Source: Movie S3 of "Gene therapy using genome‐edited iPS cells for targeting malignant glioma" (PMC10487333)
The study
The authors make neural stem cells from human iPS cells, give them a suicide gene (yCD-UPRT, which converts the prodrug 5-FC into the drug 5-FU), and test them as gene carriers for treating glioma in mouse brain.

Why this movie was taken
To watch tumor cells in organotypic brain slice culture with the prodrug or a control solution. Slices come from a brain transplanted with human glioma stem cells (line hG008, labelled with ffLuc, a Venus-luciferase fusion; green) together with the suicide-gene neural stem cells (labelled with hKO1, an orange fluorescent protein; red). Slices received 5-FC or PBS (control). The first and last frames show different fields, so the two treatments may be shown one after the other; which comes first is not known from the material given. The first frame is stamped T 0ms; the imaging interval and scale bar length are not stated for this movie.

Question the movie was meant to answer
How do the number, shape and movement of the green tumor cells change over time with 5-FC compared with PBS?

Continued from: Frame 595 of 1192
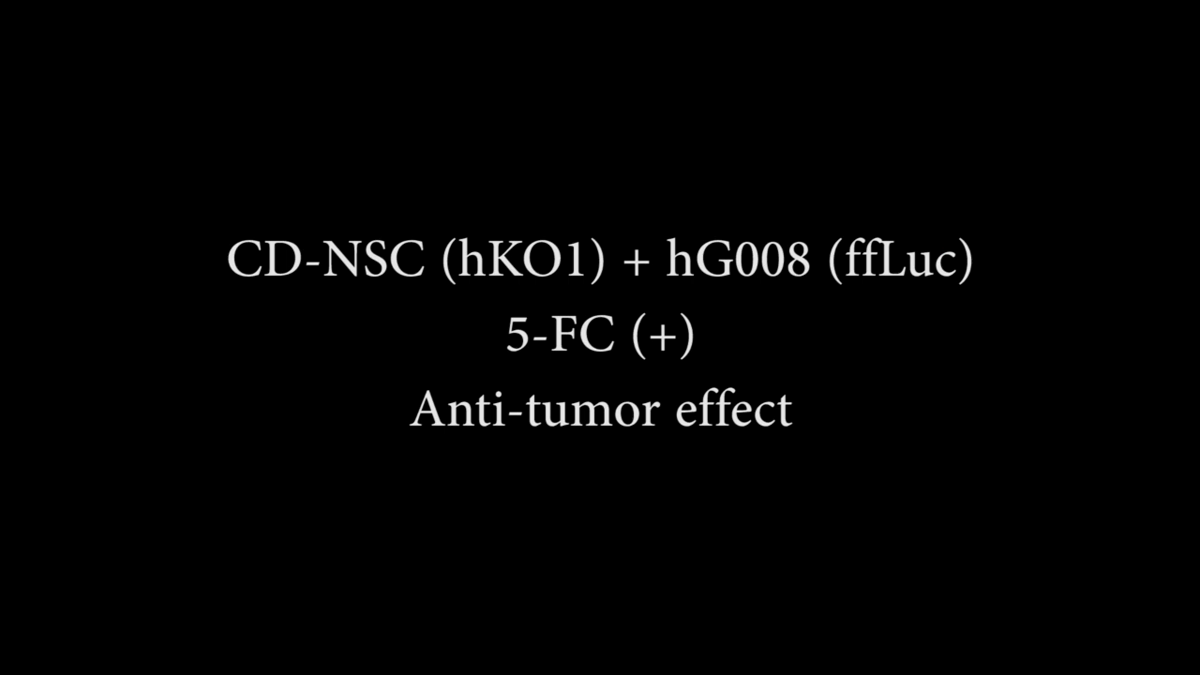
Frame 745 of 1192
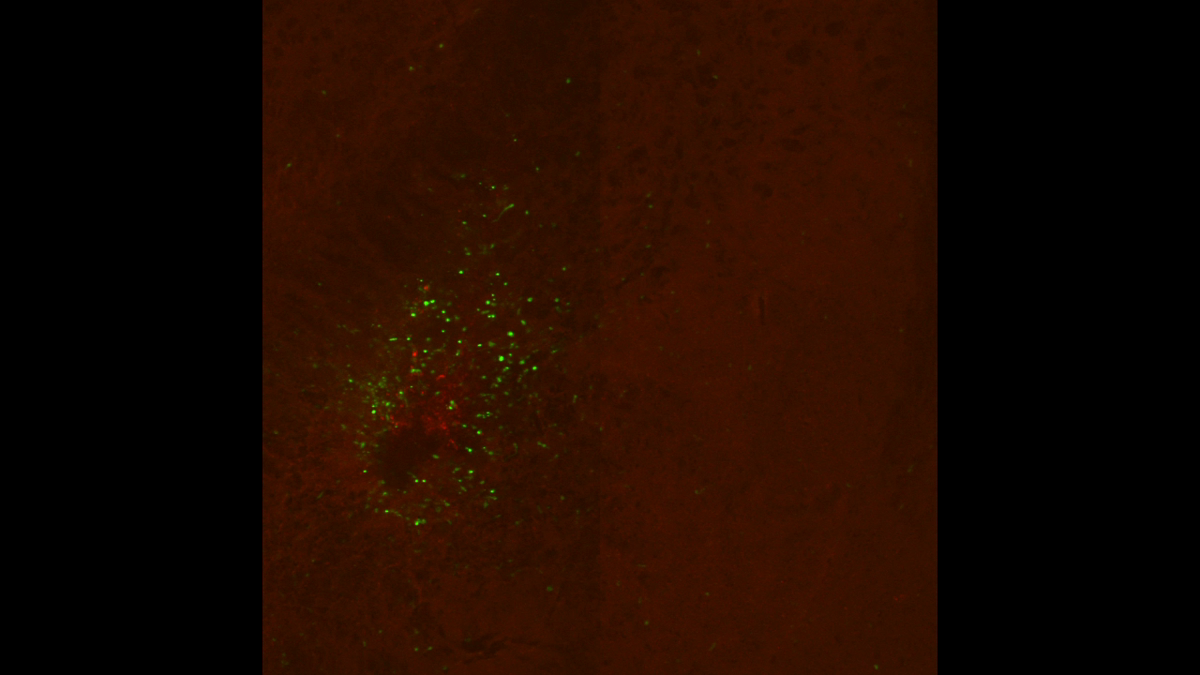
The glioma stem cells in this second slice, captioned 5-FC (+), start out mostly compact and rounded. Venus-positive dots scatter around the hKO1-positive carriers and a dark, cell-poor patch beside them; only a few cells, such as one slender cell well beyond the core, keep an extended process. The recording's clock starts at zero here and the scale bar is drawn at the same length as before, so this is the slice's starting state, at the control's magnification, and not a drug response that has been watched.

The fair comparison is with the control near its own time zero, which was also mostly made of compact cells and grew its long, branched forms only over the following days. This slice has fewer visible tumor cells, so the two grafts were not matched, but it still has many.

The carriers form a patchy, irregular cluster with few distinct cell bodies, from dense packing, poor focus or damage. The dark patch could be an injection cavity, a tissue gap or a depression. Killing would need these same cells to stop, fragment or disappear over time.

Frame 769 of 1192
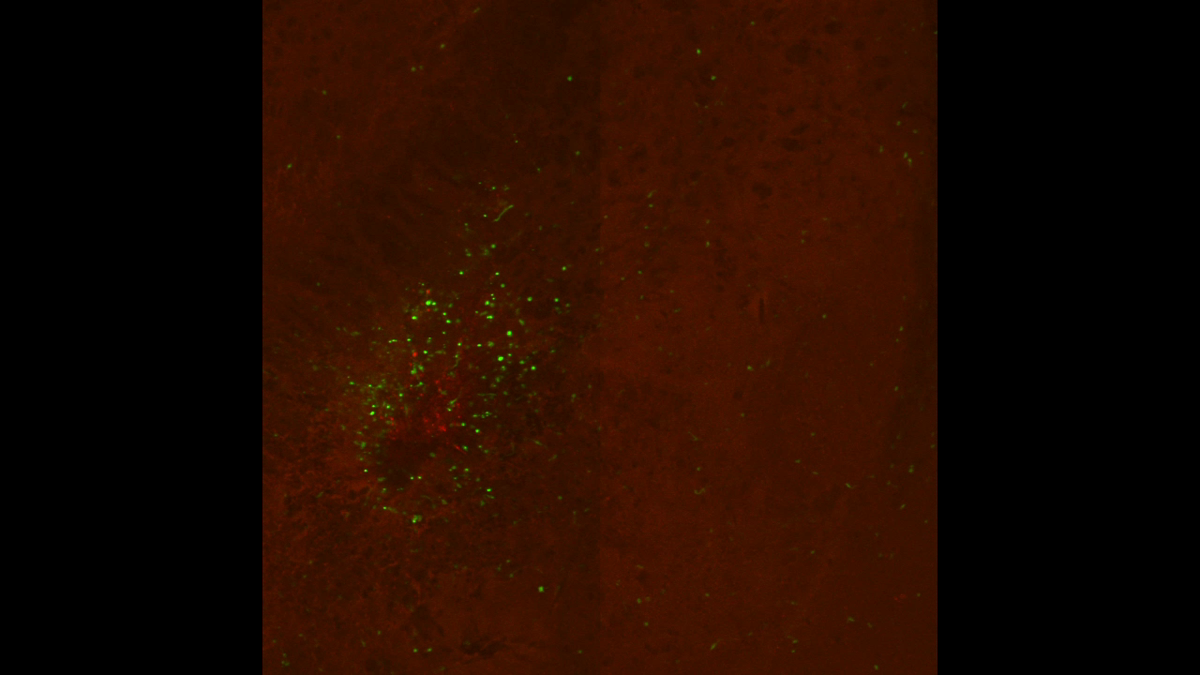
The glioma stem cells near the suicide-gene carriers mostly stay rounded, with little process growth and no clear wave of fragmentation. Several dots near the carriers dim, but neighbouring cells persist, so bystander killing is not established. The slender cell beyond the core keeps its shape and position. Around the dark patch, tumor cells shift slightly together, which fits local tissue deformation better than migration. These cells are not frozen: over these first hours their positions change about as much as the control's did at the same stage, tissue settling included.

Far from the core, many small Venus-positive cells, some short and elongated, brighten gradually almost where they were first faintly visible. There is no advancing front, and tissue texture sharpens too, so these are probably cells already dispersed through the tissue and coming into focus, as in the first slice. The graft is therefore more widespread than I described, and a rise in visible cells is not proliferation. The hKO1-positive carriers persist as a patchy cluster. If 5-FC is already in the medium, which the caption does not time, its damage is still sublethal.

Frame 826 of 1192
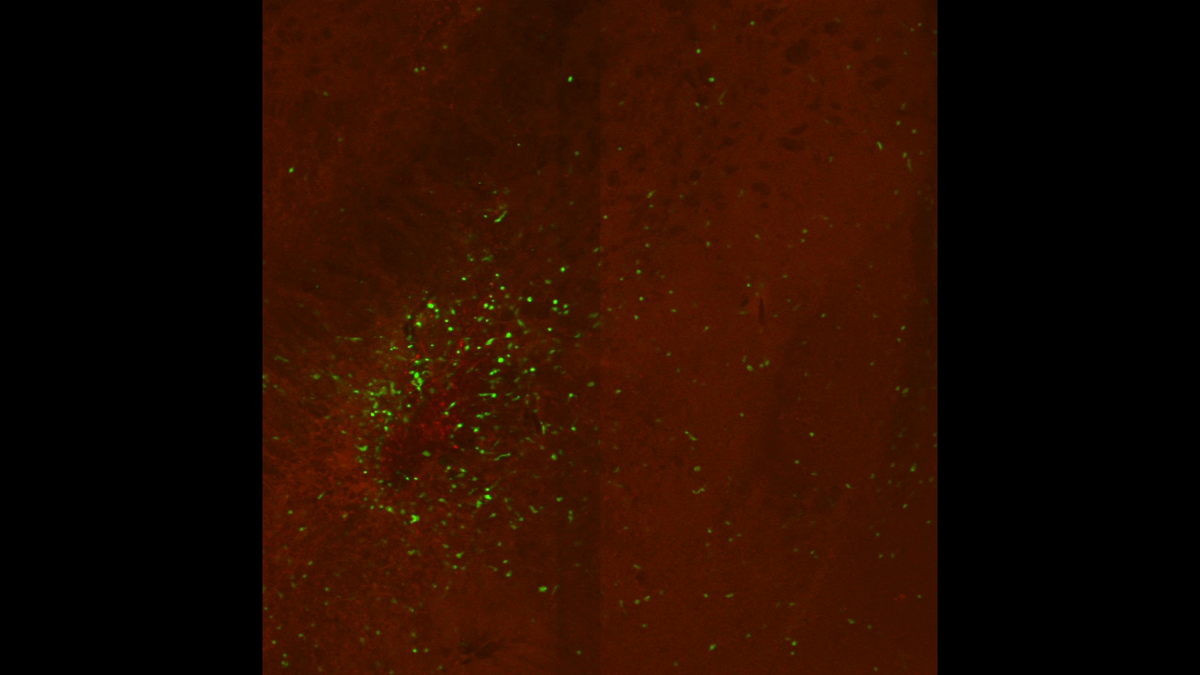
The glioma stem cells are still alive in this 5-FC slice and many are remodelling, so bystander killing is not yet visible about 18 h into the recording, if the imaging interval is the same as in the control. Among the compact cells on the carriers' side facing the wider tissue, more Venus-positive cells become elongated or curved, so their rounding was not a settled drug response. At the upper edge of the dark patch, a small forked group brightens and grows into a tight cluster, by local movement or by cells coming into focus; I see no clear divisions. The slender cell beyond the core holds its shape for much of the interval, then shortens and thickens late, as in either retraction or a migratory step. Near the carriers the cells rearrange as much as those in the control's core.

Below the core, many more cells brighten gradually in place, again better explained by focus than by spread. The dark patch fills with faint hKO1 signal and a few tumor cells, so it was probably a depression or cavity rather than a zone of killing. The carriers look more diffuse, but focus could explain that. If 5-FU is being made, its damage remains sublethal here.

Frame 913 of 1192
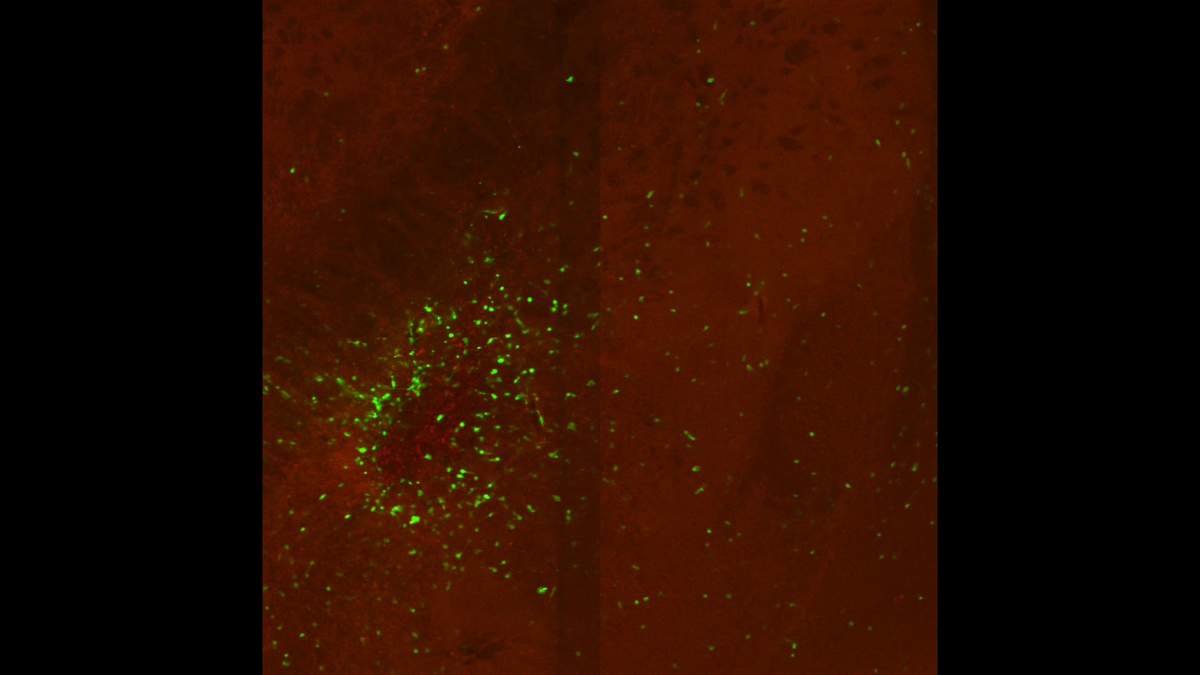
The glioma stem cells in this 5-FC slice are now coming to a halt. Early in the interval those near the carriers still elongate and shift, and on the outer flank Venus-positive cells thicken and join into a branched strand. Then the tissue falls still: by the end most cells keep the same place and outline for hours, with only a few, such as those in the strand and along the dark patch, still moving. Over about 4 h only one cell in twenty shifts by more than half a cell diameter, a third of the share seen before. The control's core showed no such slowing at the same age or later. Loss of motility before loss of cells is what sublethal 5-FU damage would look like, though failing slice health could do the same.

The slowing is not confined to the carriers' neighbours. Distant cells settle too, and cells nearest the carriers are the last to stop, so no front spreads outward from the drug's presumed source.

The hKO1-positive carriers slow as well. They lie as small, separate bodies without long processes through the former dark patch, and only late in the interval do their brightest bodies dim slightly. Tumor cells are not being lost: the number visible levels off.

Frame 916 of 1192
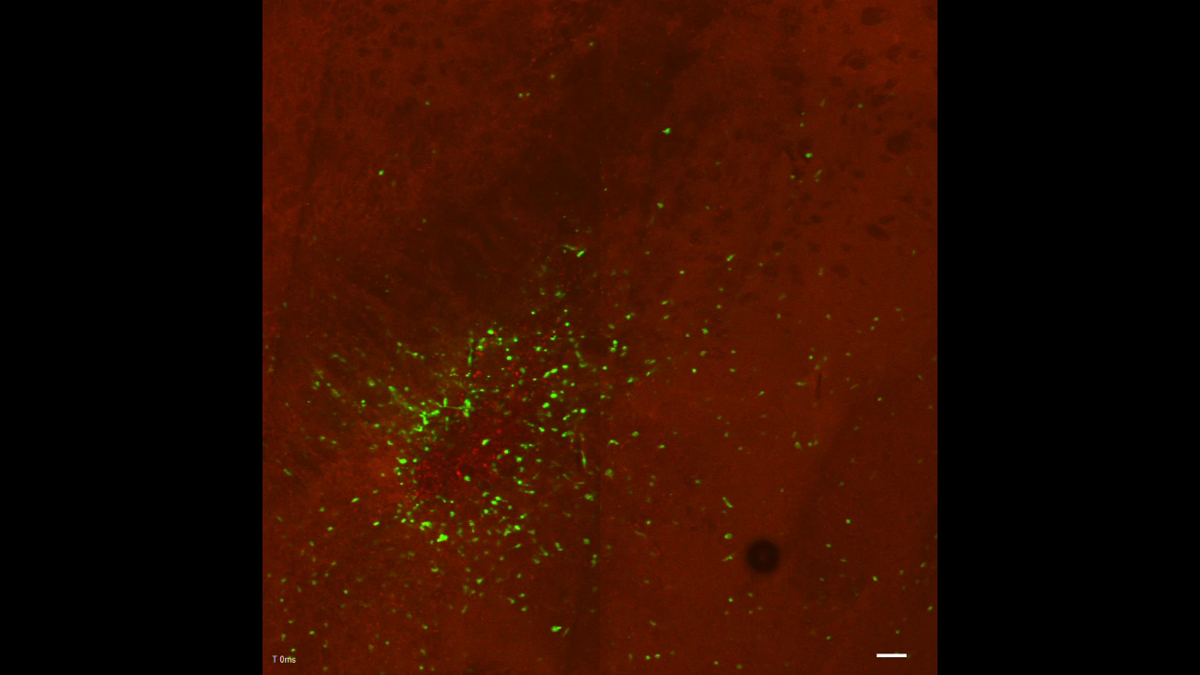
The same graft carries over into a new recording, so the glioma stem cells' joint displacement is a repositioned slice, not migration. The clock reads zero, and the hooked cell above the core, the branched strand on the carriers' outer flank and the distant cells all keep their arrangement while the field turns by about 10°. Landmark cells have barely changed shape, but they had almost stopped changing already, so this does not show how much time passed.

The control slice, which got no 5-FC, was interrupted and reset in the same way, so the reset is not by itself evidence that the prodrug was added here. The 5-FC (+) caption covers both recordings, and the tumor cells' slowdown came before this point. When the drug entered the medium remains unknown.

Several hKO1-positive carriers still show as distinct compact bodies in the core, so most have not broken up. Venus dims in some distant cells, probably through a change of focus. The round dark disc is probably a bubble, not tumor loss.

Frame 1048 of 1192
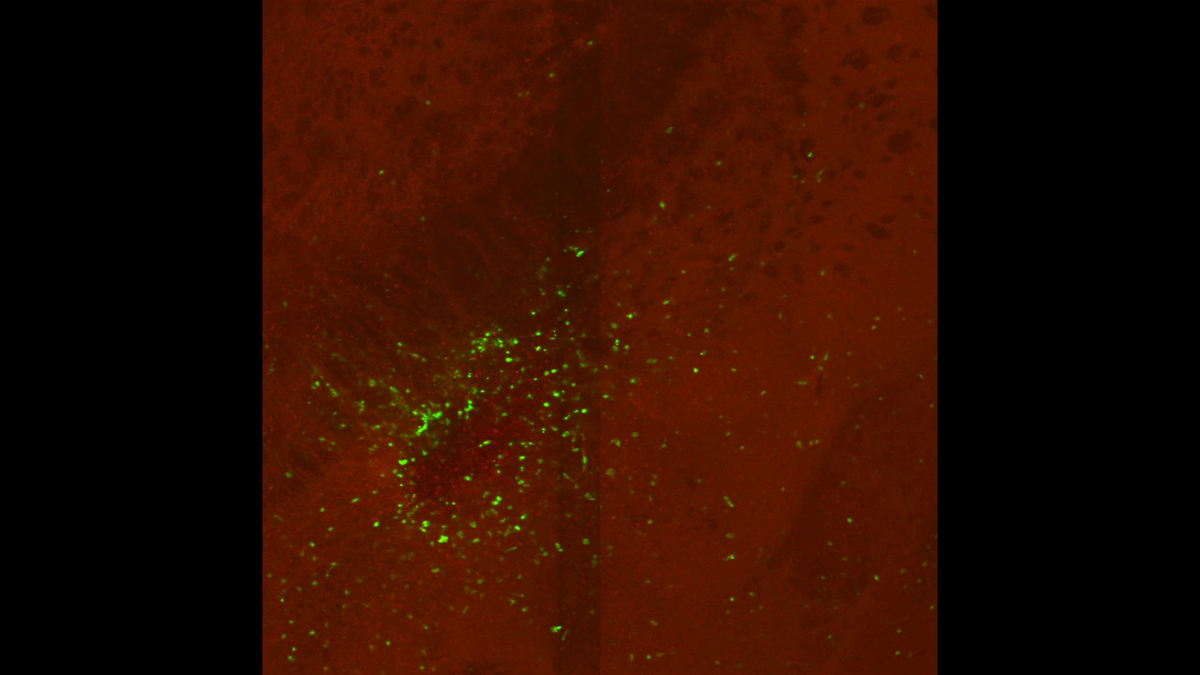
The glioma stem cells, which had nearly stopped before the reset, finish stopping, and the carriers now fade. In the first hours the thin bridge in the outer flank's branched strand breaks, leaving separate clumps, and Venus-positive cells around it shorten into compact dots. After that almost every cell holds its shape and place, while the control at the same stage was lengthening and migrating.

The distinct hKO1-positive bodies dim over the same hours, their brightest area roughly halving in about 7 h and then shrinking further to a faint, grainy patch. That is expected if yCD-UPRT loads the carriers with their own 5-FU metabolites, and the carriers in the control brightened instead. Tissue background does not fall with them, which argues against a general loss of signal, though local focus or bleaching could contribute. Because most tumor cells had slowed first, carrier loss did not lead the response.

Tumor cell number hardly changes: the Venus-positive area drops by about a tenth early and then stays flat, and I see no clear fragmentation. The effect looks like growth and motility arrest more than mass killing, or a decline of the whole slice.

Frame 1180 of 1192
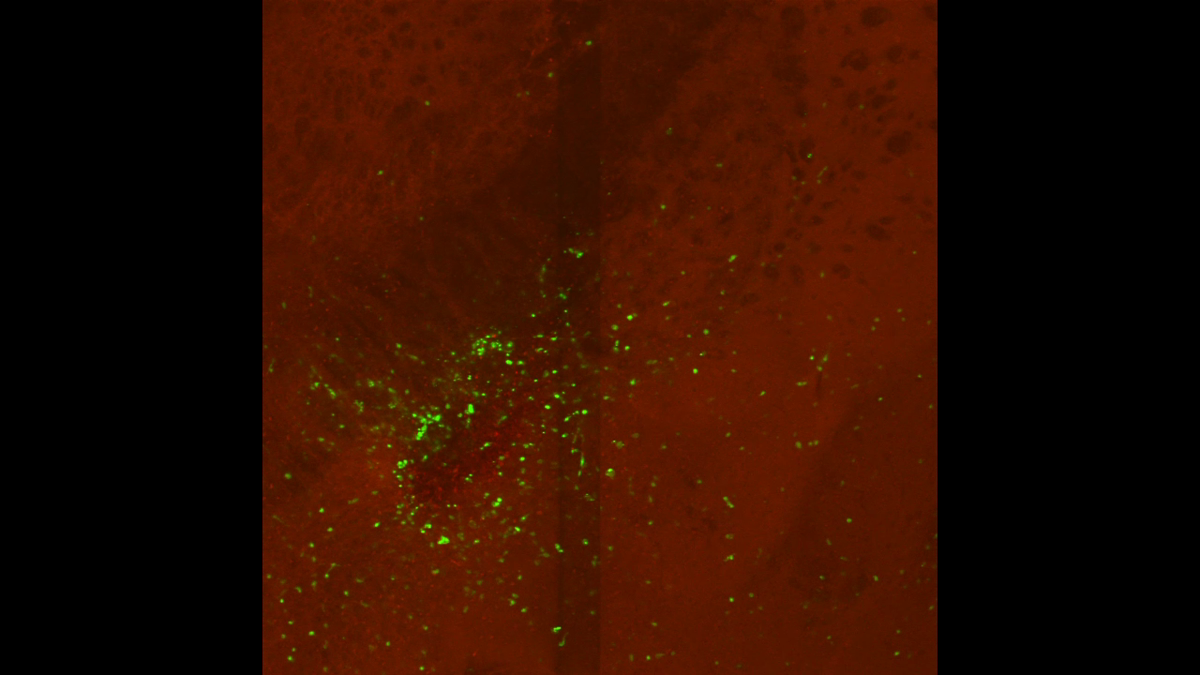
The glioma stem cells in this slice are now almost immobile and stay that way for the whole interval, about 29 h. On the carriers' outer flank the forked Venus-positive strand keeps its form and stays joined, and the round bodies at the core's upper margin, already separate at the start, only become brighter and sharper. A few cells thicken or dim in place. There is no clear new process growth, division, beading or fragmentation, and the number of tumor cells holds level, so cells are neither multiplying nor being cleared.

The hKO1 signal remains grainy, without recovering distinct cell bodies. Near the carriers and far from them the arrest is equally complete. A small diffusible drug such as 5-FU could reach the whole slice, but so could a general failure of the culture, and the movie does not separate them.

Compared with the control, the strongest difference is this sustained loss of motility and branching. Rounded Venus-positive cells could be arrested, or already dead with Venus persisting; without a viability marker the shape alone cannot decide.

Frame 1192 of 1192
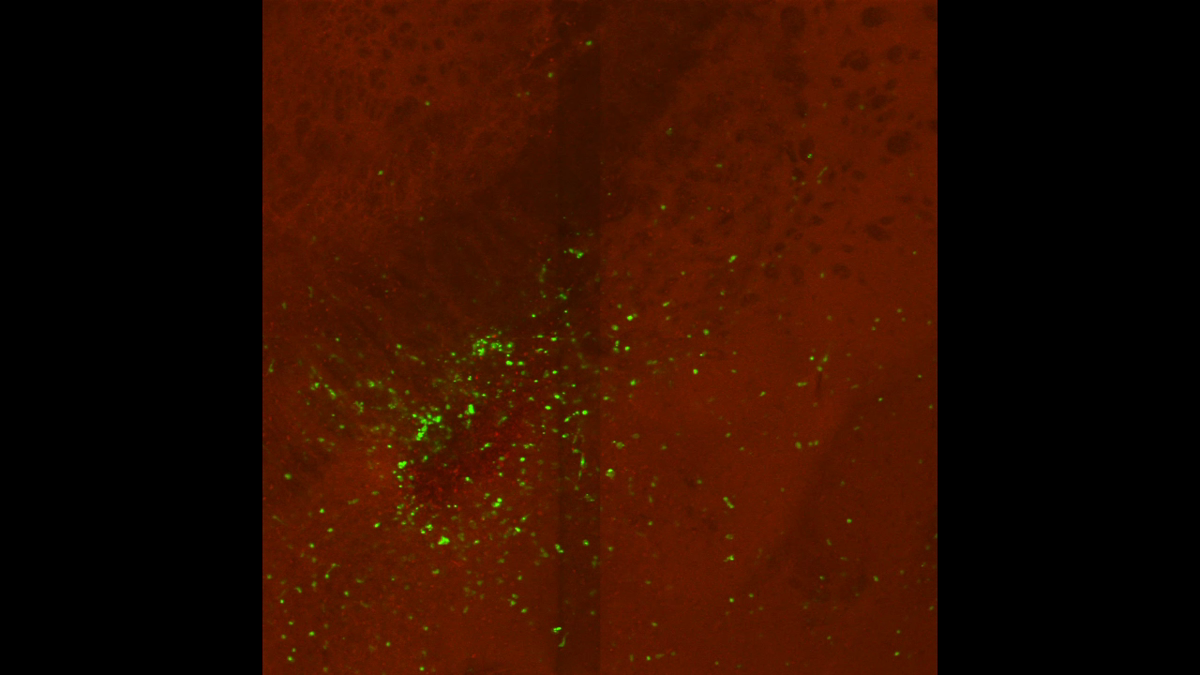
The glioma stem cells end the recording static, about 61 h into this part if the interval matches the control's: near the carriers, the Venus-positive cells stay rounded and in place, with no visible new processes, divisions or fragmentation. The forked strand on the outer flank and the round bodies at the core's upper margin neither break down nor vanish. The hKO1 signal stays grainy, without distinct carrier bodies returning.

In this 5-FC slice, shape and movement therefore changed more clearly than cell number. Tumor cells slowed, withdrew and stopped, whereas those in the 5-FC-free control kept branching and moving to the end. That fits bystander 5-FU stopping tumor cells before clearing them, and Venus could persist for a time in dying cells. A viability marker, and 5-FC on a slice without carriers, would separate arrest from death and drug effect from declining slice health.

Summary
Neural stem cells carrying yCD-UPRT should convert 5-FC into 5-FU, which can diffuse into neighbouring glioma stem cells and block their DNA synthesis and RNA function. Times are frame numbers. A clocked movie of the first graft gives 20 min per 1.5 frames; I assume the same for the second.

The opening caption labels the first slice 5-FC (−), the control. Venus-positive tumor cells surrounded the hKO1-positive carriers and had infiltrated beyond them (154). They extended processes for about 38 h (238–322), survived a repositioning and clock reset (325), then lengthened, branched and migrated in a saltatory way for about 59 h (433–592), with one probable division (471–481). The carriers stayed motile.

A caption announced 5-FC (+) (595). The second slice started with compact tumor cells at its time zero (743–745), which remodelled about as much as the control for some 18 h (to 826). They then slowed to a near halt before the second reset (826–913). After it (916) a tumor strand lost its thin bridge, the carriers' distinct bodies faded (by 1048), and the cells stayed almost fixed, many still Venus-positive, to the end (1192).

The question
The movie answers this partly. Movement differs most: in about 4 h roughly one in five control cells shifted by more than half a cell diameter throughout the second recording, whereas in the 5-FC slice the share fell from about 13% to 5% before the reset (805–913) and to 1–3% after it. Shape differs too: control cells grew long and branched, 5-FC cells stayed or became compact. Number differs by absence of growth more than by killing. Distinct Venus-positive bodies rose from about 560 to 760 in the control's second recording, with Venus area more than doubling, but stayed near 360 in the 5-FC slice, with area about a tenth lower. Early rises in both slices are probably mostly cells coming into focus.

When 5-FC was added is not shown, and the reset does not mark it, because the control was reset in the same way. The slices were not matched at the start. It is one slice per condition, so failing slice health could also explain the arrest.

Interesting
1. Tumor arrest came before the carriers faded, and it did not spread outward from them: distant cells settled too, and cells nearest the carriers stopped last (835–913). 5-FU may equilibrate through the whole slice, or the slice may have been failing. I am fairly sure of the order and pattern, not of the cause. Test with 5-FC on slices without carriers, a viability marker and 5-FU measurements over time.

2. A tumor cell beside the track in the control moved by extending a process, compacting and shifting its body, and it reversed heading (433–544). This suggests local probing more than sustained attraction to the carriers. I am fairly sure of the movement, but it is one cell. Test by tracking many cells in 3D, with and without carriers.

3. Tumor cells in the control formed thick, radially aligned strands, and a faint Y-shaped structure brightened without advancing (484–544). Cells may follow vessels or axon bundles, as this line does in other work [PMC6503361], which could shape their exposure to carriers and 5-FU. Confidence is low, since focus or autofluorescence could mimic this. Test by labelling endothelium and axons.

